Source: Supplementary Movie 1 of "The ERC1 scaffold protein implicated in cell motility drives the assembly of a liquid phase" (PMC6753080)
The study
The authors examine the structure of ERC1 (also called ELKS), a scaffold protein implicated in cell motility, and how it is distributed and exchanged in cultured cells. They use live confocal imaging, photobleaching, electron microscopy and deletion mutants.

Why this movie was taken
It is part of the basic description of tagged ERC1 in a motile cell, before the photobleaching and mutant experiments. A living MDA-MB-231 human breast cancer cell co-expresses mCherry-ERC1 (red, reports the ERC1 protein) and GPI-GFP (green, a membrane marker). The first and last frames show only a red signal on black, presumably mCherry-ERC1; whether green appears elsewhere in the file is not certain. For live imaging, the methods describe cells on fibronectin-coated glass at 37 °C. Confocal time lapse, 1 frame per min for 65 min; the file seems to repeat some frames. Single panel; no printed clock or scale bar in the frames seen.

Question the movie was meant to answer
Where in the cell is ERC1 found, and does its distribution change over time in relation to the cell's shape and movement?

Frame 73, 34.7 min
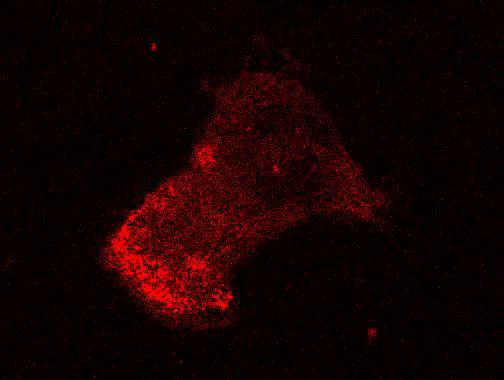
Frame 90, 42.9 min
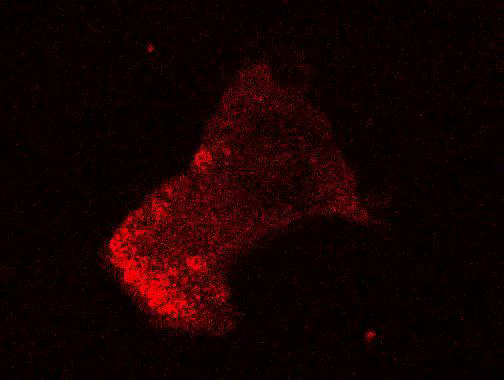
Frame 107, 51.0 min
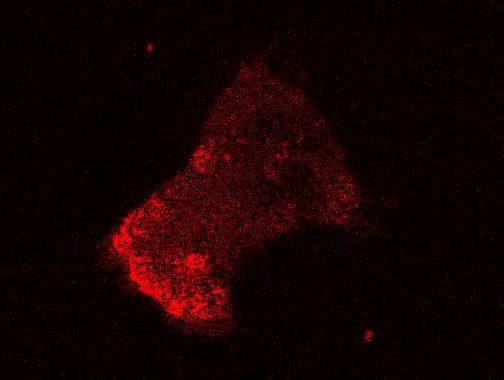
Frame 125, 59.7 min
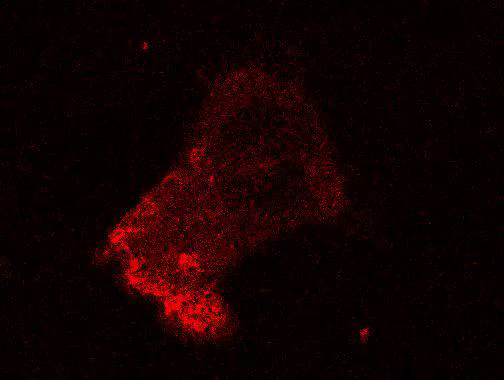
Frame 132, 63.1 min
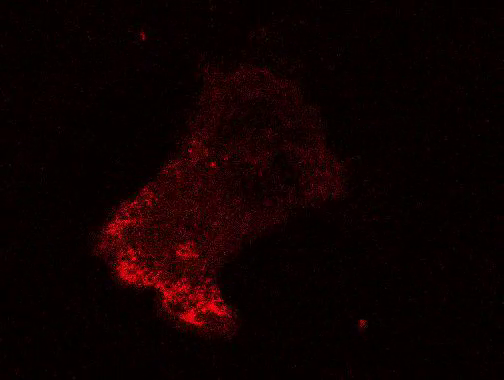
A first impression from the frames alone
Long-lived ERC1 patches look annular, with a dim centre. In the close-ups at about 42-50 min the small patch behind the band resolves into a ring of clumps around a darker core (clearest at 44.3 and 50.1 min). The flank patch takes a similar open, hollow form at 46-53 min. The notes call both simply patches. From other work, ERC1/LL5/liprin platforms lie around focal adhesions rather than on them, and LL5 proteins associate with podosome-type structures, so ERC1 could be encircling an adhesion, a podosome- or invadopodium-like core, or a membrane invagination. If so, persistence could come from the enclosed structure. The rings are only a few clumps across, so noise or compression may contribute; their recurrence over several frames and at two sites is what makes them worth checking.

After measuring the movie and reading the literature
ERC1 patch holes are mostly ordinary clumpiness
Two long-lived patches of the scaffold protein ERC1 in one crawling cancer cell sometimes look like rings, but when the time windows are fixed in advance most of these holes are no clearer than chance and no commoner than in other bright clumps of the same cell.

ERC1 forms clumpy platforms under the membrane at the front of migrating cells. In this one cell, two smaller patches lie apart from the front band, one behind it and one on the flank. The first reader saw both as rings and suggested that each encloses an adhesion, a podosome-like core or a membrane pit.

The tests that the claim needs mostly came out against it. The file holds 66 distinct images. With time windows fixed in advance and every patch centred in the same way, only two of six patch-windows are more hollow than a filled patch plus the movie's own noise, and only one survives correction: the rear patch at f113-123 (p=0.003), where the hole recurs in five of six images. At f88-98, when the rings look best, 21 of 99 other bright blobs in the cell are as hollow as the rear patch and 17 of 99 as the flank patch. The first reader named this as a refutation: hollows no more frequent than among random clumps.

What speaks for the rings is weaker. Single images of the rear patch at f90-100 do look annular, and windows chosen around that period gave depths matched by only 3% of 40 controls. Moving the window by one image nearly halves the depth, so I no longer rely on that result. Nor is there a secure change from solid to ring: the analyses disagree about the earlier frames.

Dim enclosed gaps are widespread in the front band of this cell, and about four persist in the front band of the cell in movie 2. The simplest account is a net-like platform with gaps between clumps, plus noise.

No cause was tested, because only ERC1 is in the file. An excluded adhesion stays possible, since ERC1 is known to surround adhesions. Invadopodia are unlikely in this cell line. The published merge of this cell shows no bright membrane signal in the patches at 40 or 60 min, a weak test at low resolution.

The paper passages, legends and figures that I read do not mention rings. What remains is one reproducible small hole in one patch of one cell, while a weak true ring could still have been missed by these tests.

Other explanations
1. Platform around an adhesion from which ERC1 is excluded (about 20%). For: ERC1 platforms around focal adhesions (PMC5034239); cortical complexes on adhesion rims in HeLa (PMC4995097); Supplementary Fig 1c. Against: no adhesion marker here; the hole moves by 3-6 px between windows. Needed test, impossible here: live paxillin.
2. Noise or compression alone (about 10%). For: 4 of 6 preset windows. Against: B f113-123, p=0.003.
3. Podosome- or invadopodium-like core (about 4%). Against: the proteins do not evidently accumulate near MDA-MB-231 invadopodia, except with active Src (PMC5773524). Needed: actin/Tks5.
4. Membrane invagination or vacuole (about 4%). Against, weakly: no bright GPI-GFP in either patch at 40 or 60 min in the low-resolution merge; neither time point is within the best ring window.
5. Focus change (about 2%): not tested.

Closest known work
PMC5034239 (opened, passages): nearest. ERC1/liprin platforms around focal adhesions, relatively stable in COS7. Same protein and a possible same geometry; adhesions were labelled there, not here.
PMC4995097 (opened, passages): KANK1 rings on adhesion rims, ELKS-containing patches stable for tens of minutes, HeLa.
PMC5773524 (opened, passages): ERC1 compartment outside invadosome cores in NIH-Src; not at MDA-MB-231 invadopodia.
PMC10337942 (opened, passages): platforms near lamellipodia and invadosomes; no ring found in those passages.
PMC8918791 (abstract only).
Left as new: at most one reproducible small hole in one patch of one cell.

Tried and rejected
My own first reading, that both patches truly become rings and are hollower than other blobs, was dropped after preset windows and equal centroid centring. A solid-to-ring transition was dropped too. Centroid radial profiles were inconclusive because a hole can be off-centre. A first control run crashed and was rerun. The decoded movie has no usable GPI-GFP channel. Limits: the surrogate has wide nulls, so a weak true ring would be missed (its 95% limit is 12-21 grey levels); no synthetic ring was put through the test. The control counts treat overlapping structures in one cell as separate.

